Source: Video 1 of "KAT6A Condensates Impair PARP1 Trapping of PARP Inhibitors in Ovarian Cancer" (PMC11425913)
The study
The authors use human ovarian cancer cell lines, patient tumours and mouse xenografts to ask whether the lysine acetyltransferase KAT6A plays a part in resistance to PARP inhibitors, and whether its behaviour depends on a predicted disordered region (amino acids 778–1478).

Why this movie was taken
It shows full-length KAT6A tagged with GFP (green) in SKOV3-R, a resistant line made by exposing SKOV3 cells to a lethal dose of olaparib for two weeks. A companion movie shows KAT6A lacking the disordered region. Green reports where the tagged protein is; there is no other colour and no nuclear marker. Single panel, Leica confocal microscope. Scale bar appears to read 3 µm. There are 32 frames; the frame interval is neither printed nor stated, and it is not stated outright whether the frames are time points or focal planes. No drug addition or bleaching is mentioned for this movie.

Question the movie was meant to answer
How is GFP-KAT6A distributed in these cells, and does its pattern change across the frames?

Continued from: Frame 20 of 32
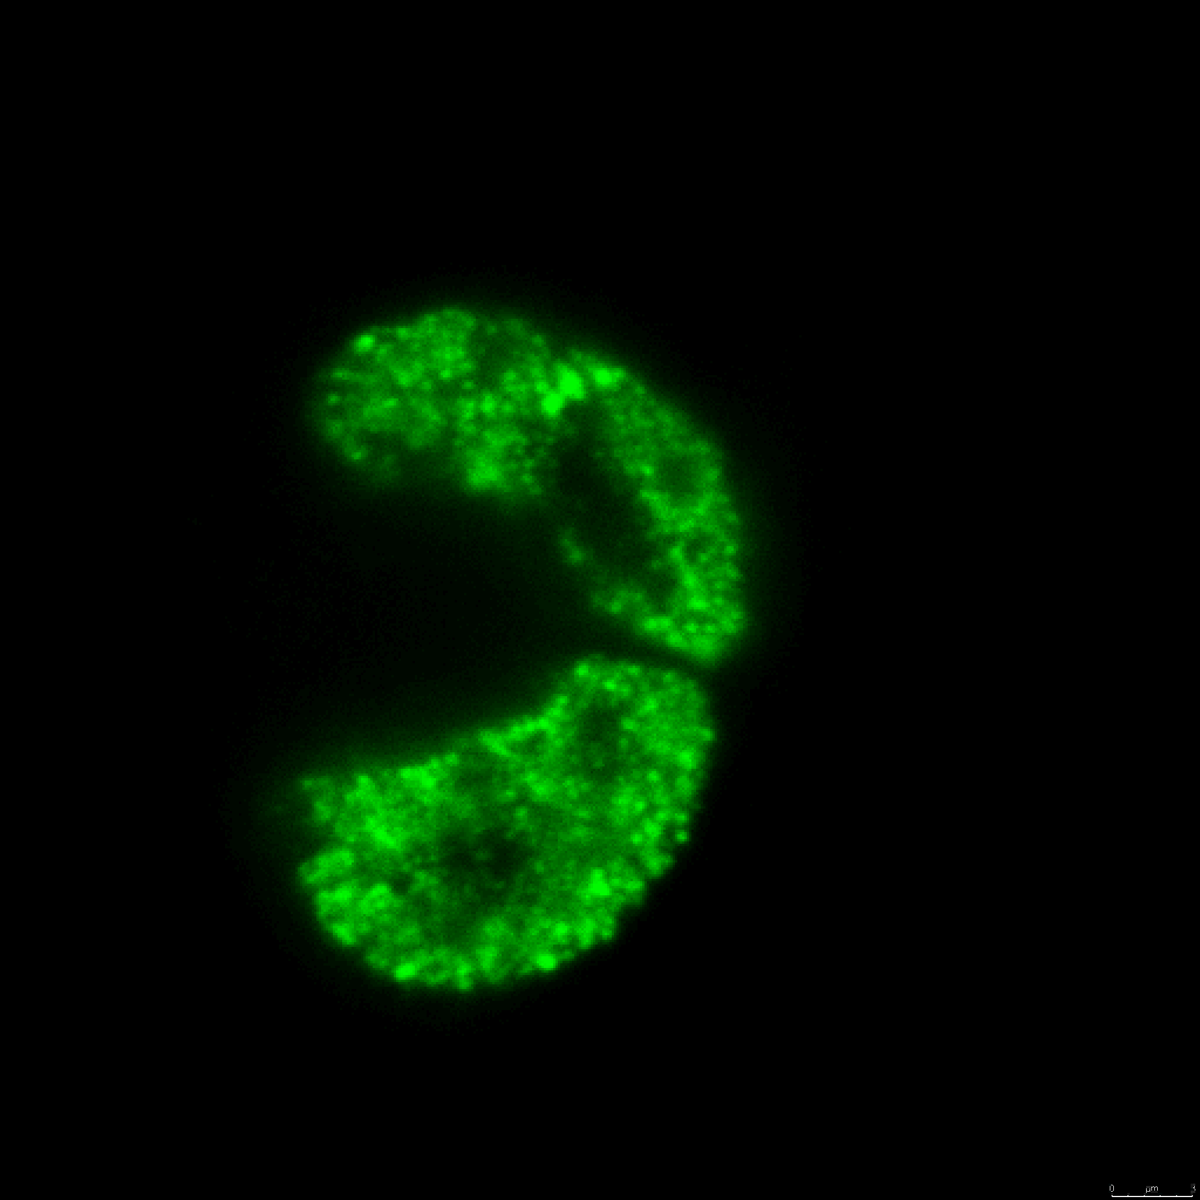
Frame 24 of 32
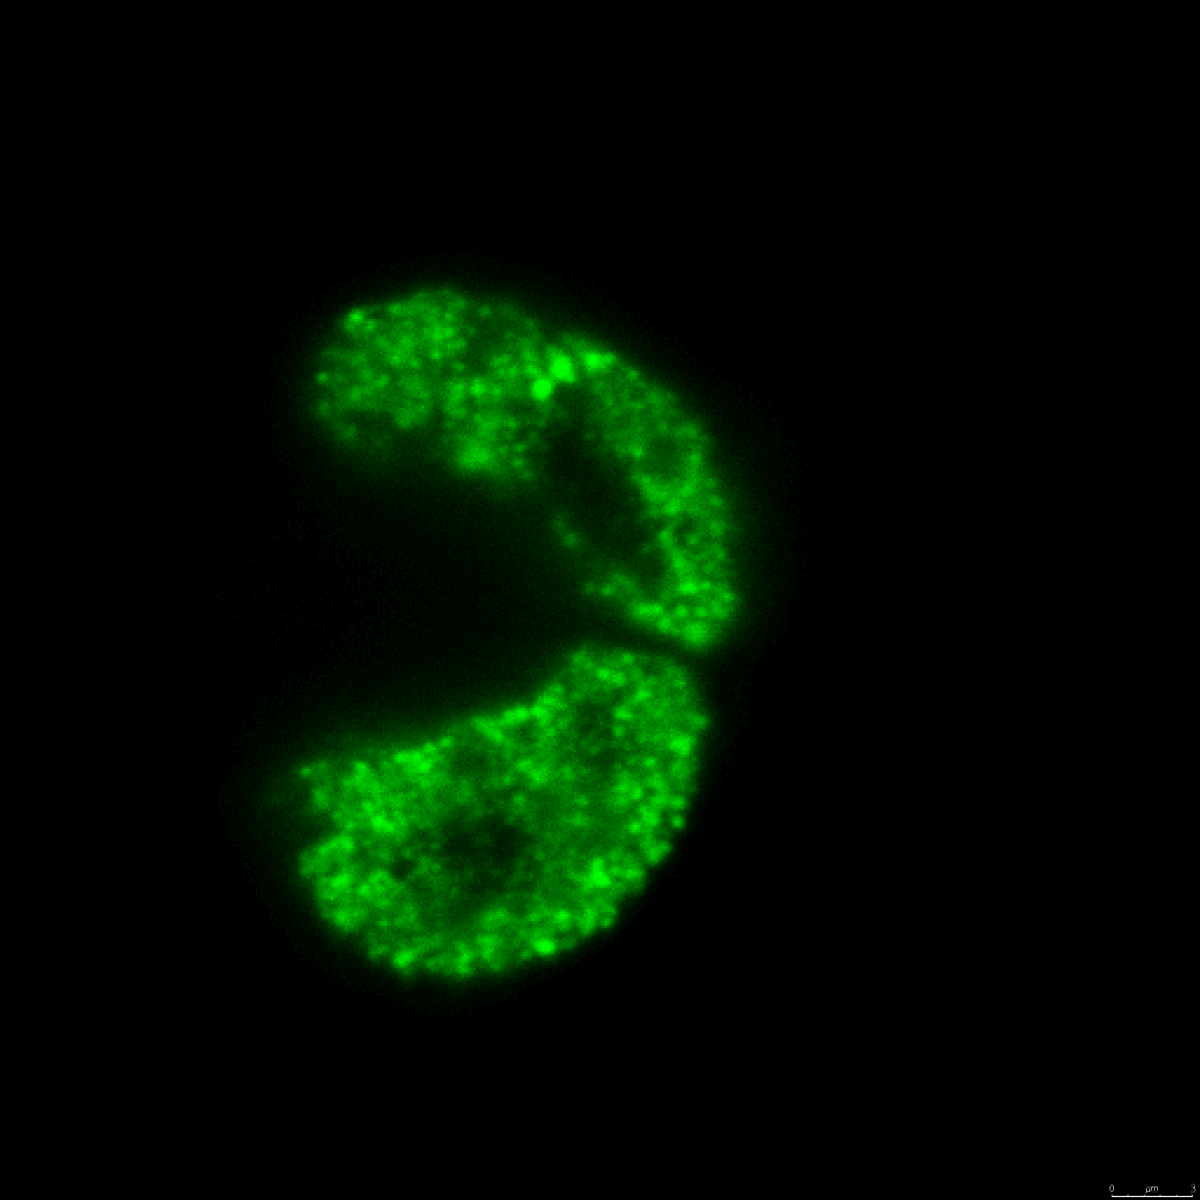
The two nuclei now mainly shift together, carrying their GFP-KAT6A clusters along, while the line joining them turns back about another 1°. Beads on the lower nucleus's outer edge move about 0.5 µm, broadly the same way as the fold clusters, which move about 0.7 µm, and the upper nucleus's far end travels about 0.9 µm. Whole-cell movement or sample drift could carry both; the extra travel at that end probably reflects slight nuclear deformation or tilting. In support, the fine pattern of the far end changes most after frame 22, and its compact punctum begins to fade. The outer beads and the ring around the dark pocket still keep their neighbours, again as expected if chromatin holds them.

The fold cluster looks more cleanly parted into two rounded bodies by frames 23–24. This is not a new split: two bright cores about 1 µm apart can already be told apart at frame 8 and in every frame here, and their clipped outlines shrink as the overall signal falls, which by itself widens the apparent gap. Rounded outlines suit condensates, but I find no sign that KAT6A has divided into new ones. A bead on the lower nucleus's outer edge also dims, as a focal change would produce. KAT6A remains nuclear, and the probable nucleoli stay depleted.

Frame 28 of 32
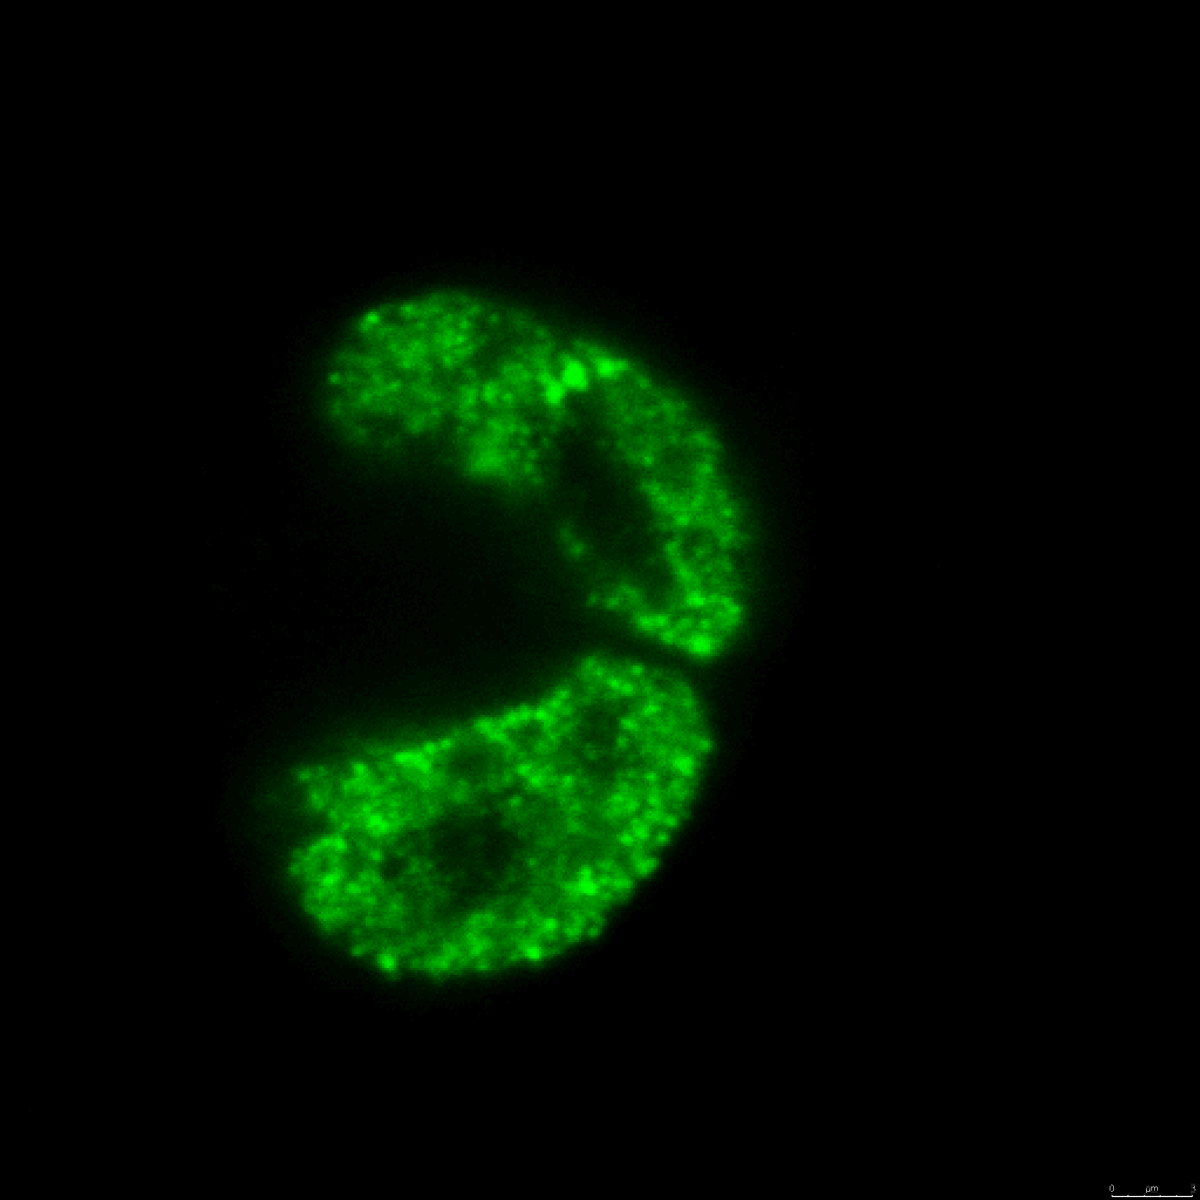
The pair of nuclei swings again in the original direction, undoing its earlier return, and GFP-KAT6A clusters travel with it. The upper nucleus's compact punctum and fold clusters move about 0.5 µm one way, while beads on the lower nucleus's outer edge move about 0.5 µm, with a component the other way. The line joining the nuclei turns about 2.3°, so the motion is a rocking to and fro. Such rocking would suit a live, shifting cell or attached pair, although sample movement remains possible. Neighbouring clusters keep their order, again consistent with anchoring to chromatin.

The two rounded bodies at the fold stay about 1 µm apart. Their gap is deepest at frame 25, when the smaller body looks smallest, and is shallower again by frame 28. A gap that opens and partly fills while spacing holds is not convincing fusion and looks like a focal effect. The lower nucleus's central void, probably a nucleolus, darkens and regains a clearer outline from frame 26, reaching about 8 µm², arguing against lasting KAT6A entry; its small neighbouring pocket softens instead. The upper nucleus's facing tip by frames 26–28 shows the puncta it had in the opening frames rather than those seen around frame 12. Clusters that vanish and return in the same places have probably left and re-entered the focal plane, which also rules against a simple ordered stack of focal planes.

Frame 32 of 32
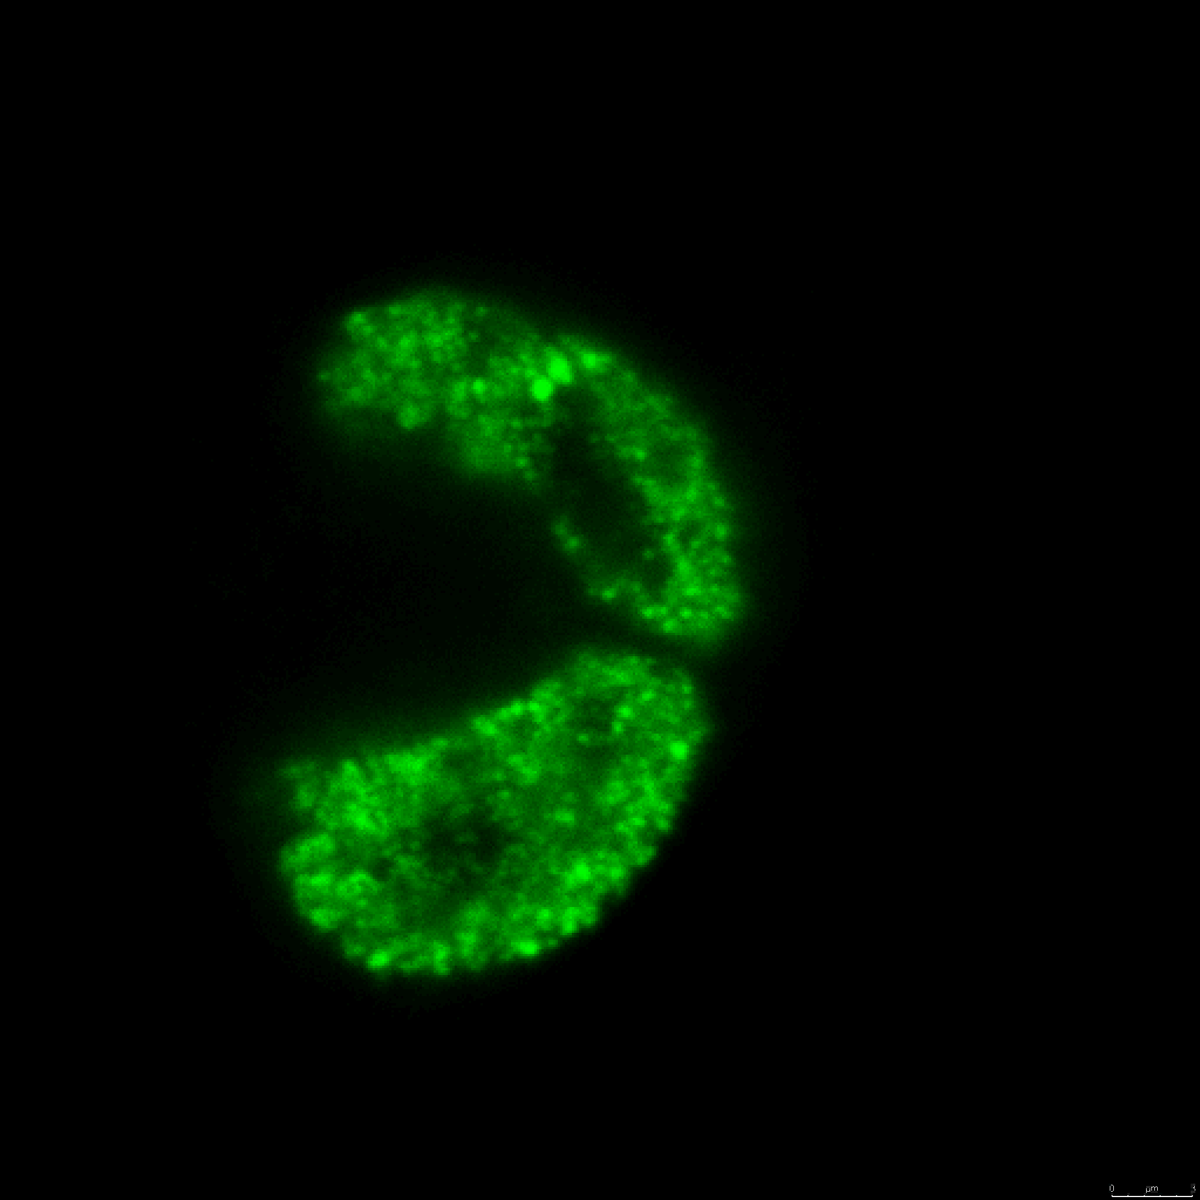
GFP-KAT6A remains nuclear and clustered to the end, while both nuclei shift mostly together. The fold clusters travel about 0.6 µm and the lower nucleus's outer-edge beads about 0.2–0.5 µm in broadly the same direction, and most keep their neighbours. The line joining the nuclei rocks back about 1° and forward again, with almost no net turn.

The two bodies at the fold stay about 1 µm apart and both are round and distinct at frame 32. Their partly filled boundary at frame 28 was therefore not the start of fusion; two lasting bodies passing through focus fits better. The lower nucleus's central void shrinks to about 5 µm² and blurs, while beads on the rim of the void near its facing end stand out. At frame 32 the bright spot at the upper nucleus's facing tip disappears and the tip again resembles its appearance around frames 11–18, another reversible change that points to tilt or refocusing. The patch at the upper nucleus's concave edge blurs and fades more than its nucleus does; local KAT6A loss is possible, but focus is likelier. Since frame 1 the signal has fallen by about 40% in the upper nucleus and 30% in the lower, probably through bleaching, with defocus adding to the upper one's loss.

Across the movie, then, full-length KAT6A holds a stable punctate pattern, largely excluded from probable nucleoli. Tagged KAT6A also gives nuclear puncta in U2OS cells, overlapping acetylated histone H3 (PMC3902925), so the pattern need not be peculiar to resistance. It fits chromatin-anchored clusters or condensates, but without recovery after bleaching or clear fusion, liquid behaviour remains unproven.

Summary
KAT6A acetylates histone H3 on chromatin, according to other work, and its disordered region may let it form condensates. Here full-length GFP-KAT6A stays in two presumed nuclei from frame 1 to 32. It forms many sub-micrometre puncta and merged patches over a dimmer nucleoplasmic pool and is depleted from probable nucleoli.

The nuclei drift by about 0.6–0.8 µm by frame 9. Each then turns about 3° in its own place by frame 12, and the pair swings together by about 4° by frame 16. It turns back about 2° by frame 24 while shifting 0.5–0.6 µm, swings forward about 2° by frame 28 and ends with little net change. This rocking suits time points. So does fine detail that disappears and returns, such as the puncta at the upper nucleus's facing tip, because an ordered stack of focal planes would not revisit them. Cell and sample movement remain indistinguishable.

Clusters keep their neighbours throughout, as expected if chromatin anchors them; distances between neighbouring regions change by only about 0.05 µm. Two round bodies at the upper nucleus's fold are distinguishable from frame 8 onward and stay about 1 µm apart. Signal falls by about 40% in the upper nucleus and 30% in the lower, probably through bleaching, with defocus adding to it. No real-time interval is known.

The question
The movie partly answers the question. Distribution is clear in this one pair: GFP-KAT6A is nuclear, punctate and uneven, with probable nucleolar depletion, as frames 1, 9, 16, 24 and 32 all show. Identity of the compartments is inferred, because there is no nuclear marker. Tagged KAT6A is also punctate in the nuclei of U2OS cells (PMC3902925), so puncta alone need not mark resistance.

The broad pattern is stable. Fine detail changes: pockets sharpen and fade, and the lower nucleus's central void blurs by frame 16, clears partly by frame 28 and blurs again by frame 32. Such reversals favour refocusing over lasting redistribution. I see no convincing fusion, splitting or exit from the nucleus. In the companion movie, KAT6A lacking the disordered region is much smoother, without comparable puncta, around a lobed darker area. That agrees with a role for the region in clustering, but it is one dimmer, rounded cell with no nuclear marker, so expression, cell state and localisation could also explain the difference. Neither movie shows liquid behaviour or a role in resistance.

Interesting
1. Two round KAT6A bodies at the upper nucleus's fold keep their spacing from frame 8 to 32 without merging. Their cores stay at the display's maximum, so they are at least twice as bright as the average nucleoplasm by the end, but any fading is hidden. They could be condensates or compact chromatin domains; modelling of nucleoli suggests that a surrounding chromatin network can keep neighbouring droplets from merging (PMC8613291). I am confident they are there, but unsure what they are. Fast z-stacks without clipping, a DNA label, half-body bleaching and the deletion mutant at matched expression would help.

2. Beads of KAT6A surround a small dark pocket near the upper nucleus's outer edge that lasts nearly the whole movie, clearest at frames 9 and 16. It may be a body that excludes KAT6A, such as a speckle or small nucleolus, with active chromatin around it. Confidence is low to moderate; co-staining for SRSF2, PML and fibrillarin would test this.

3. Two curved, indented nuclei flank a shared, nearly unlabelled space and rock together, though each also turns partly on its own. They may belong to one binucleate cell, perhaps after failed cytokinesis, or to attached neighbours. The shared motion is fairly clear; its cause is not. Membrane, lamin and tubulin markers, DNA content and fixed reference beads would separate these possibilities, and counts in parental cells would show whether resistance matters.

